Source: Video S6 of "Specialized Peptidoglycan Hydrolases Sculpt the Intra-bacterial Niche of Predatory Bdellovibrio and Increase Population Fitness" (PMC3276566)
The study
The authors study two Bdellovibrio bacteriovorus genes, bd0816 and bd3459, related to genes for peptidoglycan-modifying enzymes. They film wild-type and deletion-mutant predators with live bacterial prey, and examine the enzymes' activity and structure.

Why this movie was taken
It shows wild-type B. bacteriovorus HD100 with two touching E. coli prey cells in the centre of the field, for comparison with a similar movie using Acinetobacter baumannii prey. The methods name the E. coli prey for time-lapse as K-12 MG1655; the caption says only E. coli. Single panel, phase contrast, 100x objective, no fluorescent marker. Predator and prey were mixed, left 10 min at room temperature, then placed on a 1% agarose-Ca/HEPES pad. The methods give one image per minute; playback is 7 frames per second. No clock is printed, and the file contains repeated frames, so exact elapsed time is unsure. Scale bar 2 µm.

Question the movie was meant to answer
What happens to the shape of each of the two prey cells during predator attack, including where they touch?

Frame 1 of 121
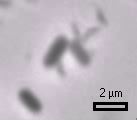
Wild-type *Bdellovibrio* is at the attachment stage of its attack, and the *E. coli* prey still hold their normal shape. *E. coli* stays a rod because its peptidoglycan, a mesh of glycan strands cross-linked by short peptides, resists turgor between the inner and outer membranes. From other work, *Bdellovibrio* attaches to the outer membrane, squeezes through a small pore in it and the wall, and settles in the periplasm, where it digests the prey's cytoplasm. Around entry, predator enzymes cut peptide cross-links, so the loosened wall usually rounds into a bdelloplast. Bd0816 and Bd3459 are candidates for this step, and this predator has both. Two touching prey let us ask whether each wall deforms on its own and how the contact site responds.

Here both touching prey are straight, round-ended rods meeting at one end, so no wall softening is visible yet. A slender predator abuts the flank of the denser prey cell, and two more converge near the contact end of its paler partner; all remain outside, though phase contrast cannot prove firm attachment. The partner's lower phase density could mean lost cytoplasm, or just a thinner or slightly defocused cell. A nearby rod without an obvious predator offers a useful comparison.

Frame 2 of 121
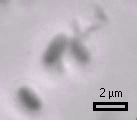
The attack has not visibly advanced: both touching *E. coli* remain elongated and still meet at one end, so their walls are still holding a rod shape against turgor. All the cells, including the rod with no obvious predator, blur together, which points to a focus shift. The softer outline and apparent curve of the denser prey therefore cannot be read as wall loosening.

That prey also looks paler toward the contact end. Cytoplasm could be leaking or condensing there, but a slight tilt out of focus is more likely over one frame step, about a minute at most.

The two predators near the partner prey keep their places and angles despite the blur, which fits attachment by one pole better than chance passage, though the agarose could also hold them still. The predator at the denser prey's flank is now only a faint smear, so whether it has begun to enter cannot be judged.

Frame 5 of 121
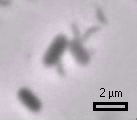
The predators are still outside and the prey walls are still load-bearing: with focus restored, both touching *E. coli* are straight rods meeting end to end, with no rounding or flattening at the contact. The denser prey is evenly dense along its length again, so its apparent curve and pale end came from focus, not cytoplasm leaking or condensing.

The predator at its flank is distinct again, with most of its slender body projecting outward from nearly the same site. The two at the partner's contact end also keep their poles toward it. Holding position this way strengthens the case for attachment, and they may be preparing an entry pore, although no penetration is visible. A faint bump on the partner's outer flank could be another predator seen obliquely.

The partner stays paler than the nearby rod even in better focus, making an early loss of density more plausible, though tilt or thinness remains possible. Near-identical intervening frames suggest little real time has passed.

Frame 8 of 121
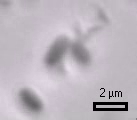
The attack still has not visibly passed the attachment stage: both touching *E. coli* stay elongated and joined at one end, so their peptidoglycan is probably still bearing turgor. The denser prey again looks bent and pale toward the contact, but the nearby rod with no obvious predator softens at the same moment. As this look reversed once before, it is better explained by that end lying at a different height than by local wall cutting or cytoplasm loss.

The two prey now look closer in density because the denser one fades more than its partner. That weakens my earlier suggestion that the partner is losing density, since some of the difference may come from depth, though real loss is not excluded.

The two predators at the partner's contact end keep their angles, which fits continued attachment by one pole. The predator at the denser prey's flank is too blurred to show whether it has begun to enter.

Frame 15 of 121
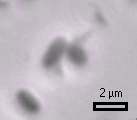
The paler partner prey is probably being invaded, and its wall is starting to give way. The shorter of the two predators at its contact end loses visible length and then can no longer be made out, while the partner becomes shorter, broader and denser. Entry best explains this combination, although the predator could have detached or moved out of focus. The change spans only a few distinct images, probably minutes.

As a predator squeezes in, enzymes that cut peptide cross-links would let turgor push the rod toward a sphere. Bd0816 and Bd3459 are plausible contributors, but a wild-type movie cannot assign the effect to them. The added predator body and the thicker, rounder cell could both raise phase density, which argues against my earlier idea of cytoplasm loss.

The denser prey and the nearby rod stay elongated under similar blur, so softening appears confined to the partner despite their contact. The longer predator remains outside the partner, though fainter, and the flank predator still projects from the denser prey.

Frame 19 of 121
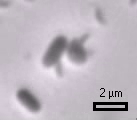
The partner prey's wall has really yielded: with focus restored, it is a short, broad oval, only modestly longer than wide, so the rounding seen under blur was not a focus effect. This is best read as an early bdelloplast, with enough peptide cross-links cut for turgor to widen the rod while the remaining mesh still holds the cell together. The shorter predator is still not visible outside, which supports entry. The darker patch toward the contact end could be its body or condensed prey cytoplasm.

The longer predator still projects from the partner, with less of it visible, so it may be starting to enter or simply be tilted. A faint projection on the outer flank may be another attached predator.

The denser prey remains a straight rod with its predator clearly outside, and the nearby rod is also unchanged. Wall softening is therefore confined to one prey cell, and the touching neighbour shows no visible dent.

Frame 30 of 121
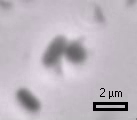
The invaded partner prey is settling into its bdelloplast form, and its loosened wall is holding rather than bursting. It shortens and widens a little more, to about 1.2 by 1.0 µm, and its interior now looks more evenly dense. The earlier dark patch can no longer be separated from the rest, so it cannot be used to place the predator inside. Turgor has probably neared a new balance with a partly uncut peptidoglycan mesh, since most of the shape change came earlier.

The longer predator is probably entering the same cell as a second invader. Its projecting body shortens from about 0.7 to 0.5 µm, and the first part of that loss comes while focus is still equally sharp, so blur alone does not explain it, although tilting could contribute. Later fading to a short stub coincides with blur and is less certain. The denser prey's flank predator shortens only as the field softens, which fits defocus. Its prey is still a rod, and its paler contact end again matches the blur. The two prey remain in contact, with no clear dent in the rod, so obvious wall loosening is still confined to the invaded cell.

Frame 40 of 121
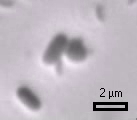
A second predator has probably entered the partner prey almost completely. With sharp focus restored, only about 0.1 µm of the longer predator is left, as a small corner on the rounded cell, whereas the denser prey's flank predator regains its full length in the same image. Blur would have hidden both, so entry is the better reading, although tilting over the surface is not excluded. The partner itself is now almost as wide as it is long and remains dense and intact, so its wall is still containing turgor. The faint projection on its outer flank is clearer and fits another predator still attached outside.

The denser prey is still a rod, and its predator projects well clear of the flank. Its middle may be slightly wider than before, but focus makes a change this small uncertain. Its paler end has switched to the one away from the contact, which supports tilt over cytoplasm loss. The two cells now touch along a broader front, mostly because the partner has widened toward its neighbour, yet the rod shows no obvious dent there.

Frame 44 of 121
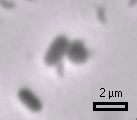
The denser rod's wall may already be starting to yield, while its touching neighbour holds steady as a bdelloplast. The rod is still clearly elongated, but with sharp focus it is about 0.84–0.87 µm wide, against about 0.77 µm earlier at similar focus, and it is slightly shorter, whereas the nearby rod with no obvious predator keeps its width. A change this small is tentative, but early cutting of cross-links would let turgor widen the cell in this way. Its predator still projects from the flank at the same angle and full length, so if this is real, softening begins before the predator's body goes in.

Only about one new image separates these views, probably a minute. The bdelloplast keeps its compact, dense shape, so its partly cut wall is still containing turgor. The small corner left by the longer predator is slightly softer, but a change this small cannot be called further entry, and the fainter outer-flank projection does not show that predator leaving or entering. The rod's far end has regained some density, further evidence that the earlier paleness was tilt. The contact site still shows no clear dent.

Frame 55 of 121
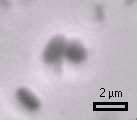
The second prey's wall is now yielding while its predator is still outside. While focus is still good, the denser rod widens over a few images to about 0.9 µm, shortens to about 1.65 µm and gains a more convex outer flank, then looks like a short, broad oval in the latest view. Blur exaggerates that last step, but the nearby rod keeps its size before the blur and stays clearly elongated under it, so defocus does not explain the change. Cutting of peptide cross-links would let turgor widen this cell as it did its partner.

Its predator still projects from the flank by about 0.7 µm without shortening, and only looks fainter in the blur. Wall loosening therefore begins before the predator's body enters. Enzymes released at the attachment site could explain this; a second, hidden predator could too.

The partner remains an intact bdelloplast, and its more oval look is probably focus. The cells stay touching, but any flattening at the contact cannot be judged yet.

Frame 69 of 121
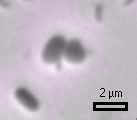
The second prey's wall has yielded, because with focus restored this cell is a short, broad oval of about 1.5 by 1.0 µm, clearly wider than the nearby rod, which stays narrow and straight. That confirms my reading from the blurred view. The rounding is incomplete: its outer flank bulges while its ends stay distinct, so enough cross-links have probably been cut for turgor to widen the cell while the remaining peptidoglycan still restrains it.

Its predator has probably started to enter. It still projects by about 0.45 µm, but that is roughly a third less than before this cell swelled, and the view is sharp. The swelling prey could cover some of its base, though probably not the whole difference. Softening therefore appears to begin before this predator goes in, unless an unseen one entered first.

The partner remains a round, intact bdelloplast, with a faint projection still on its outer flank. The two cells touch along a short stretch with a faint paler seam. The partner stays convex there, and any flattening of the second cell is too slight to establish.

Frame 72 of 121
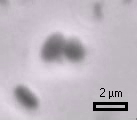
The second prey's predator may now be completing entry. Its projecting body disappears in a single new image, probably about a minute, leaving only a faint broadening where it met the flank. Around the same time this prey looks broader and rounder, as expected if the predator's body moves into the periplasm while turgor keeps stretching a partly cut wall.

That same image is out of focus, however. The partner's outer-flank projection fades too, and this predator dimmed to a smear under an earlier blur and then returned. A slender cell elsewhere stays visible, which favours entry slightly, but it may lie at a different height. Only a sharp view without the projection would settle it.

The nearby rod remains elongated, so the second prey's rounding is still specific to the attacked cell. The partner remains an intact bdelloplast, and its slightly more oval outline is probably blur. The two cells stay touching, but the merged seam prevents any judgement of flattening.

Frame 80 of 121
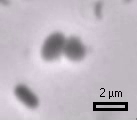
The second prey's predator has most likely finished entering. Focus has recovered enough for the partner's faint outer-flank projection to return and the nearby rod to regain crisp edges, yet no predator reappears on the second prey. The faint broadening left at its flank fades over a few new images, probably minutes, leaving an open notch beside the contact. Detachment or tilting over the prey could look similar, but entry better fits a predator that stayed fixed for so long and vanished after the wall softened.

The second prey is a smooth, broad oval, wider than the unattacked rod but less round than the blurred view suggested, so its remaining peptidoglycan still holds some elongation against turgor. With its predator now probably in the periplasm, this cell too is best called an early bdelloplast.

The partner remains compact and intact. A paler seam separates the two, and the second prey's facing side may be slightly straightened, but neither cell shows a clear dent.

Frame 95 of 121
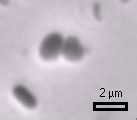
The second prey's wall is still giving way slowly after its predator's likely entry. Over several new images, probably minutes, this cell shortens slightly, widens and becomes a rounder oval of about 1.45 by 1.04 µm, while the unattacked rod keeps its length and width. Turgor is probably stretching a mesh with further cross-links cut, though enough remains intact to hold the cell together. No predator reappears at its flank, which strengthens the case for entry over tilting. Density is weighted toward the end nearer its partner, away from the former attachment site, so it does not mark where the predator went in; tilt or uneven cytoplasm could produce it.

The partner bdelloplast changes little in shape but becomes paler, while the nearby rod stays dense. Early digestion of its cytoplasm is possible; a height difference is not excluded. Its outer-flank projection persists, so that presumed predator has not visibly entered.

The cells press together along a short, fairly straight seam, but its length does not grow as the second cell widens. Any mutual flattening is therefore slight, with no clear dent in either.

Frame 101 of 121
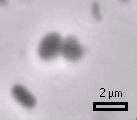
Both invaded prey hold steady as bdelloplasts, so their partly cut walls are probably close to balance with turgor. Over only two or three distinct images, probably a few minutes, neither cell rounds measurably further. The second prey stays a broad oval with no predator back at its flank, still consistent with entry, and the nearby rod keeps its shape.

The second prey's density, earlier weighted toward the end near its partner, now looks more central as focus softens. A small height or tilt change explains that shift, so it says little about the position of the predator's body or of condensed cytoplasm. The partner remains somewhat paler than its neighbour, so early digestion is possible but has not visibly progressed. Its outer-flank projection fades with the blur, which is not evidence of entry.

The cells stay pressed together, but the seam blurs, so the slight mutual flattening I suggested is neither strengthened nor ruled out. Neither wall shows a clear dent.

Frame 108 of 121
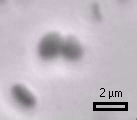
Neither bdelloplast visibly advances here: both prey stay intact, compact and pressed together, so the peptidoglycan left in each is still holding turgor without bursting. Only about two new images separate these views, probably a couple of minutes. The second prey looks a little rounder in the last one, with its density shifted away from one side. The partner and the unattacked rod pale and soften in that same image, however, so focus explains this better than further wall cutting or movement of cytoplasm.

The rod's loss of density without any obvious predator also shows how weakly paleness alone supports digestion in the partner. That rod remains elongated, so rounding is still limited to the two attacked cells. No predator reappears on the second prey's flank, although this blur could hide one, and the partner's outer-flank projection fades too. The contact seam merges, leaving slight mutual flattening unresolved, but neither cell shows a clear dent.

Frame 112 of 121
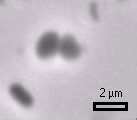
Both invaded prey persist as stable bdelloplasts, with their remaining peptidoglycan still containing turgor. There is only one new image here, probably about a minute later, and its better focus restores the second prey to an evenly dense, broad oval. Its rounder, lopsided look was therefore blur, not further wall cutting or cytoplasm moving. No predator reappears on its flank in this clearer view, which again favours completed entry over a predator hidden by defocus.

The unattacked rod regains its full density, but the partner stays paler than both other cells. That makes early digestion of the partner's cytoplasm somewhat more plausible, though a thinner or slightly higher cell could look the same. The faint projection on its outer flank returns, so that presumed predator has not entered.

The two bdelloplasts meet along a short seam that looks fairly straight on the second prey's side, consistent with slight flattening under contact. Neither cell is clearly dented.

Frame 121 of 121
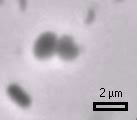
Both invaded prey end the movie as intact bdelloplasts. Over a few new images, probably minutes, neither rounds further, so their remaining peptidoglycan still holds turgor. No predator reappears on the second prey's flank, consistent with completed entry. The partner stays paler without progressive loss, so early digestion remains unproven. Its faint outer-flank projection persists beside a slightly angular outline, making the partner less evenly round than I described earlier. An external predator could be attached there.

A slender, predator-like cell away from the prey abruptly changes angle, so at least that cell is not locked in place by the agarose.

Across the movie, the touching rods widened and shortened one after the other, while the rod without an obvious predator kept its shape. Wall softening therefore seems to follow each cell's own attack rather than spreading by contact. The seam remains short and fairly straight, allowing slight mutual flattening, but neither cell is clearly dented. Any role for Bd0816 or Bd3459 requires the mutant comparison.

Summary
*Bdellovibrio* turns rod-shaped prey into rounded bdelloplasts. Its enzymes cut peptidoglycan cross-links, so turgor can reshape a wall that still holds together. About 35 distinct images, one every three to four file frames, put the movie at roughly half an hour if one image is a minute.

At frame 1, both touching *E. coli* are rods with predators abutting them. By frame 15, about 4 minutes later, the partner prey shortens and widens as one predator disappears from its contact end, probably by entering. It goes from about 1.6 by 0.7 µm to a compact oval by frame 19 and about 1.25 by 1.05 µm by frame 40, while a second predator shortens steadily at the same end and almost vanishes.

The other prey may begin to widen by frame 44 and clearly does so by frames 49–54, while its predator still projects at full length. That predator shortens by frame 69 and disappears around frames 72–80, probably by entering, and the cell settles at about 1.45 by 1.05 µm by frame 95. Both bdelloplasts then persist, touching and intact, to frame 121. The nearby rod without an obvious predator keeps its size of 1.5 by 0.7 µm.

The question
The movie answers the overall shape question clearly and the contact question only partly. Each attacked prey changes from a rod more than twice as long as wide to a short, broad oval, one after the other. The sharpest evidence is frames 1, 19 and 40 for the partner, and frames 44, 69 and 95 for the second prey. By the end the second is only about 1.35 times as long as wide and the partner, slightly angular, about 1.25 times.

The cells remain in contact. Their narrow end contact broadens mainly while the partner rounds (by about frame 44) and changes little as the second cell widens. Instead, the centres of the two cells move slightly apart. Two convex ovals that just touch fit what is seen, so any mutual flattening is shallow, probably about 0.1 µm or less. I saw no clear dent in either cell. In the companion movie of touching *A. baumannii*, the invaded cell's face looks flatter along its neighbour. In the companion movie of *E. coli* attacked by the double mutant, the prey stays a rod after the predator disappears, which links the rounding to Bd0816 and Bd3459, two secreted endopeptidases that cut prey cross-links (PMC4686830).

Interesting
1. The second prey widens while its predator is still fully outside (frames 44–54). Wall-cutting enzymes may act before the predator's body enters. I am fairly confident, since the companion wild-type movie with a single predator shows prey widening before entry too; a hidden predator remains possible here. Fluorescent predators, a prey periplasmic marker and faster focus stacks would set the order.

2. The partner seems to admit two predators at its contact end (by frames 15 and 40), the second while the cell is already rounding. Rounding is reported to act as an occupancy signal that prevents later entry (PMC4686830), so this second predator, already attached at frame 1, may have been too far committed to be stopped. A faint outer-flank projection, present from frame 1, never enters and may be an excluded predator. My confidence is moderate for the second entry and low for the exclusion: detachment, tilt or debris could mimic them. Differently labelled predators, added together or after rounding, would test this, including in the mutants.

3. The partner, pale at first, becomes about as dense as the second prey by frame 40, then fades slowly by about a tenth relative to the nearby rod by frame 121. Early digestion of its cytoplasm could explain this. My confidence is low, because height affects density. Prey with cytoplasmic fluorescent protein, followed for hours, would show real loss.

